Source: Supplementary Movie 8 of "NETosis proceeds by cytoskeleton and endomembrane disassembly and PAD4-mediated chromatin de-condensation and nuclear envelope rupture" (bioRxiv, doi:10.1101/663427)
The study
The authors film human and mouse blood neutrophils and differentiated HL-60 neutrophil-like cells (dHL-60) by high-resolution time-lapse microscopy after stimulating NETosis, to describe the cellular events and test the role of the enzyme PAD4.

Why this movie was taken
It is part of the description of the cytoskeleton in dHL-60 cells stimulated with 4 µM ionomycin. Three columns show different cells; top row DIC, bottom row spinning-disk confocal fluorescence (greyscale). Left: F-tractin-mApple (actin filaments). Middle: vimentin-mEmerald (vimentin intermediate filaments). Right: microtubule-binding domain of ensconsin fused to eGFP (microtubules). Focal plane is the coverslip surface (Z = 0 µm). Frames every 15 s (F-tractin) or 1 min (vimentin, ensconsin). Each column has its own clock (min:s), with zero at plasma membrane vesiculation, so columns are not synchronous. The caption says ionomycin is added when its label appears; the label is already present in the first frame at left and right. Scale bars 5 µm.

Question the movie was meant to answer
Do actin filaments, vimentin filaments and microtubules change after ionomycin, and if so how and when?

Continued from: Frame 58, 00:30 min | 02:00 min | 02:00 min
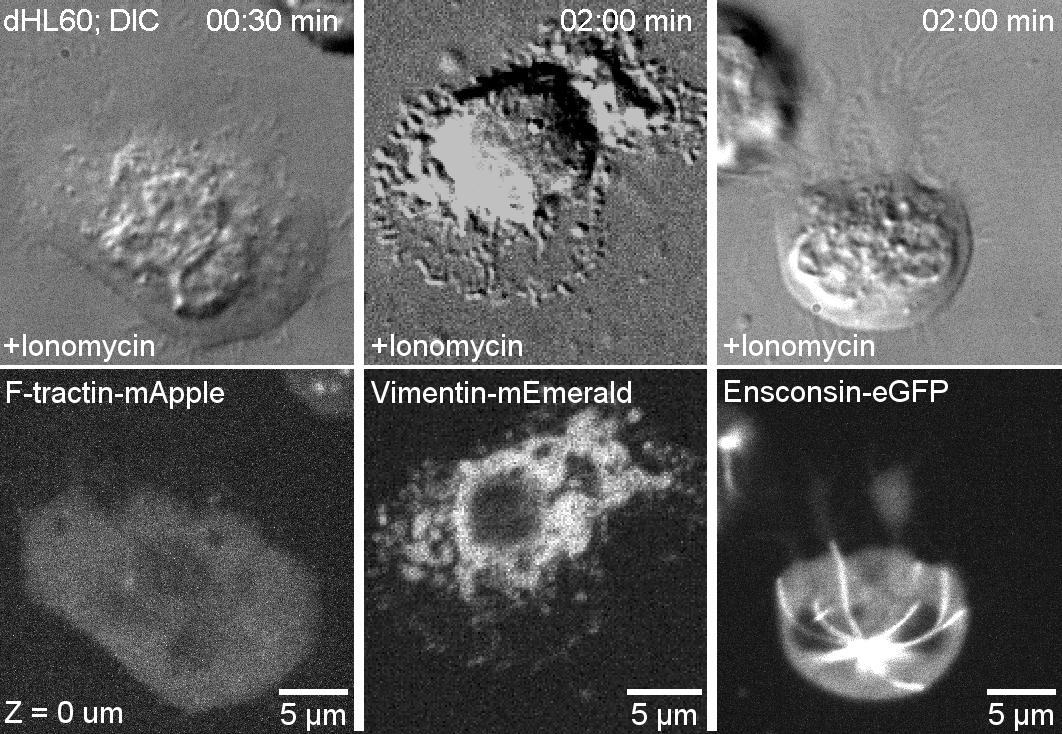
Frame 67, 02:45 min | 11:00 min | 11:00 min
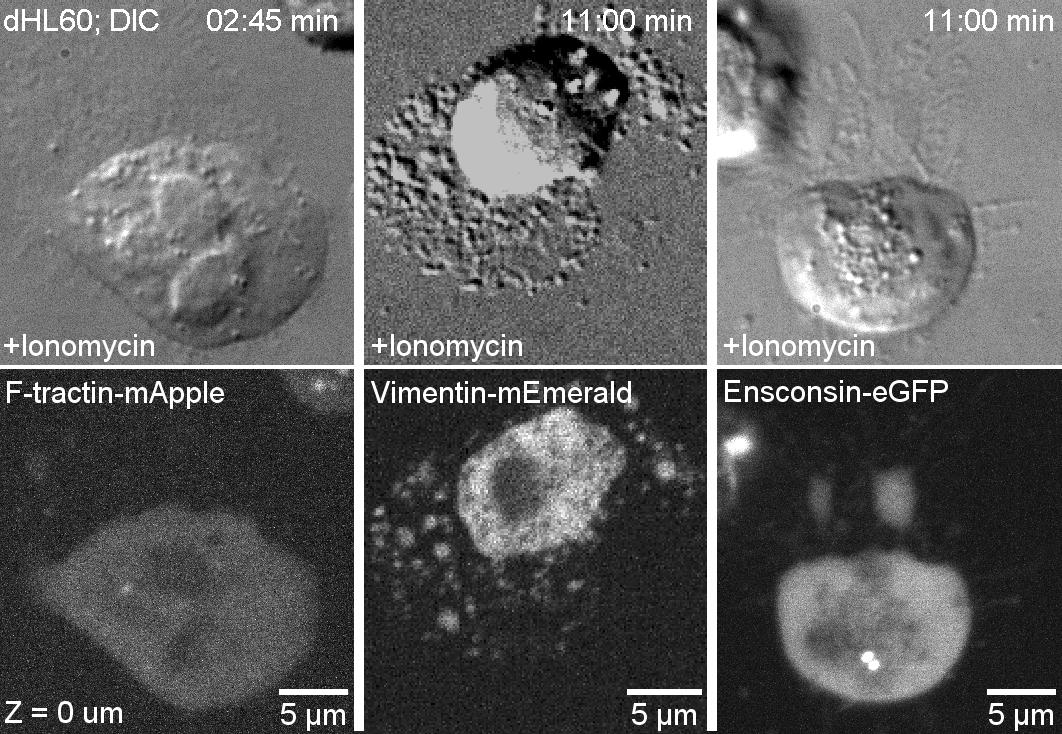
The microtubule cell loses its aster abruptly, between 03:00 and 05:00 after vesiculation onset. At 04:00 only stubs and fragments detached from the centrosome remain, so the bundles break as well as shorten, and by 05:00 ensconsin fills the cytoplasm as brighter haze, as expected when microtubules release it. The outlying patches brighten too, so they are probably stranded cytoplasm. Two dots about 0.65 µm apart remain, probably the centrioles, which resist treatments that disassemble cytoplasmic microtubules [PMC12704290].

The nuclei then change. In this cell the coarse DIC texture of the nuclear lobes smooths between 05:00 and 06:00; in the actin cell it halves between 00:00 and 02:00, leaving two smooth, rounder lobes. Condensed chromatin is probably loosening, though DNA is unlabelled. One dark oval fills with ensconsin within a minute near 08:00, the other more slowly; leakage into the nucleus or lift-off could explain this.

The vimentin cell recovers no filaments. Its ragged body rounds up, most visibly after 09:00, leaving a field of shed vesicles, some containing vimentin. Vimentin still stays out of the presumed nucleus. The actin cell pulls in its upper-left margin without rebuilding filaments.

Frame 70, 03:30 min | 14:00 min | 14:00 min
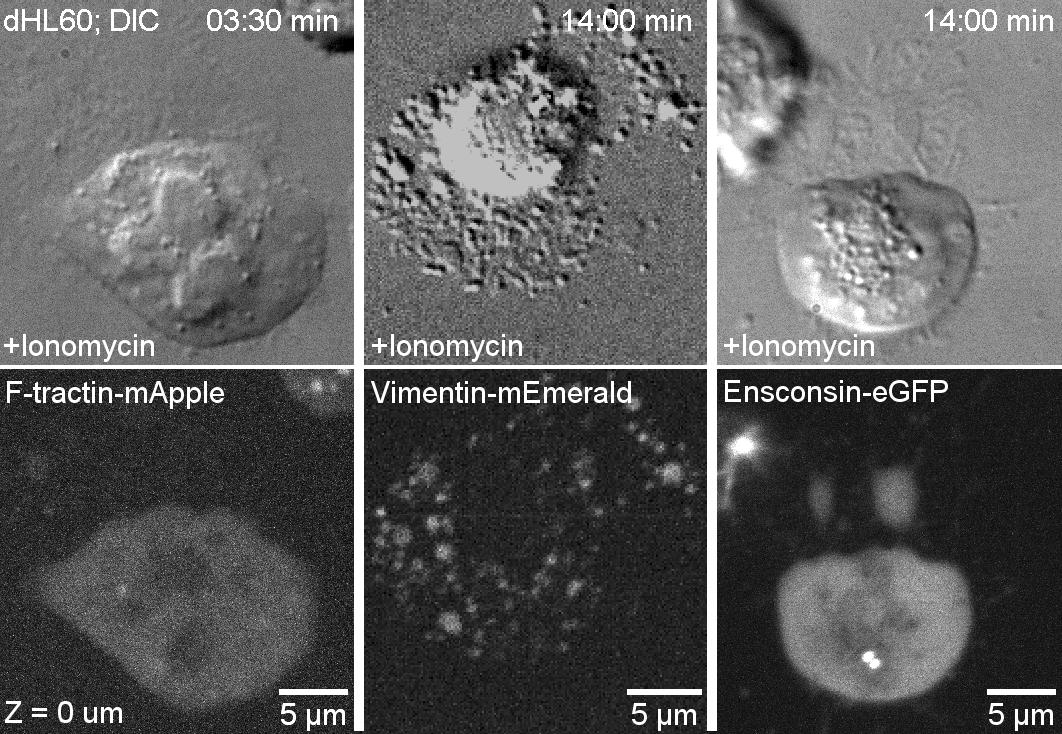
The vimentin cell probably becomes leaky and loses its soluble cytoplasm between 13:00 and 14:00. From 11:00 to 13:00 its body rounds up off the coverslip, its footprint shrinking from about 11 to 6 µm while the dark nuclear area mostly fills in, through nuclear lift or vimentin leaking inward. Vimentin in the body stays just as bright until 13:00, then disappears within a minute, yet the shed vesicles keep theirs, which rules out bleaching. Lift-off alone could empty this focal plane, but the body also loses much of its strong DIC relief and turns granular, as expected when dense cytoplasm escapes. In another ionomycin-treated dHL-60 cell of this study, a G-actin reporter vanishes just as suddenly with the same DIC change, while DNA stays inside. Dismantled vimentin would drain through a permeable membrane, whereas resealed vesicles would trap it; no membrane marker shows where it opens. DNA is unlabelled, so its release cannot be seen.

The microtubule cell still holds its ensconsin haze, so it has probably not leaked; the two presumed centriolar dots persist. The actin cell barely changes over 45 seconds and rebuilds no filaments.

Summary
Actin normally supports a neutrophil's lamella and cortex, microtubules radiate from its centrosome, and vimentin reinforces the cell interior. Ionomycin lets calcium in, and in these dHL-60 cells all three networks come apart, each followed in a different cell. Organized actin goes first and gradually: F-tractin's densest areas shrink from about -11:30 onward, most are gone by -02:45, and the last speckles disappear by 00:00. The sheet stays largely spread, so residual cortex or adhesion probably holds it. Vimentin rearranges until 00:00, then turns to haze within a minute as the membrane begins vesiculating. Microtubules remodel for at least 52 minutes, shorten briefly at -06:00 and extend again as thick bundles by 00:00; their aster breaks up between 03:00 and 05:00, leaving ensconsin haze and two dots. Nuclear lobes then lose their coarse DIC texture, within two minutes of 00:00 in the actin cell and at 05:00 to 06:00 in the microtubule cell, probably as chromatin loosens. The vimentin cell rounds up and probably leaks its cytoplasm between 13:00 and 14:00. Calcium-activated severing proteins, proteases or PAD4 could dismantle the networks, but the movie does not separate them. DNA release cannot be seen.

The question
The movie answers "if and how" clearly for these cells, but "when" only partly. All three networks disassemble. Actin thins over about eleven minutes before vesiculation (-11:30 to 00:00), vimentin dissolves just after it (00:00 against 01:00), and the microtubule aster goes last (03:00 to 05:00). This order is inferred across three cells aligned to vesiculation, one per marker. Timing from ionomycin is known only for vimentin, whose label appears at -02:00; the other two were already labelled. No vehicle-treated cell is shown, and one focal plane cannot fully exclude movement out of focus, although lasting haze in the actin and microtubule cells favours disassembly.

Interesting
1. Two adjacent ensconsin dots outlast the aster to 14:00. They are probably centrioles, which resist treatments that disassemble cytoplasmic microtubules [PMC12704290]; I am fairly confident. Neutrophils stimulated another way, with PMA, also reduce their microtubules to centrosome-like dots, which disappear as chromatin decondensation begins [PMC6138659]; here the dots outlast the nuclear smoothing. Co-imaging centrin and DNA would test this.

2. Vimentin leaves the body within a minute but stays in shed vesicles. This suggests that vesicles reseal around cytoplasm before the body leaks, and could carry soluble contents away. A G-actin reporter in another cell of this study vanishes as abruptly with DNA still inside, so I favour leakage over lift-off. Z-stacks with a membrane-impermeant dye would test it.

3. Cells differ greatly in timing: the vimentin cell vesiculates about two minutes after ionomycin, the microtubule cell after at least 52, and cells in the study's other movies after about 2, 16 and 39. Calcium entry, PAD4 level or cell state may set a threshold, but this is a guess from few cells, and reporter expression or the preparation could contribute. Calcium imaging in many cells, followed by PAD4 staining, would test it.

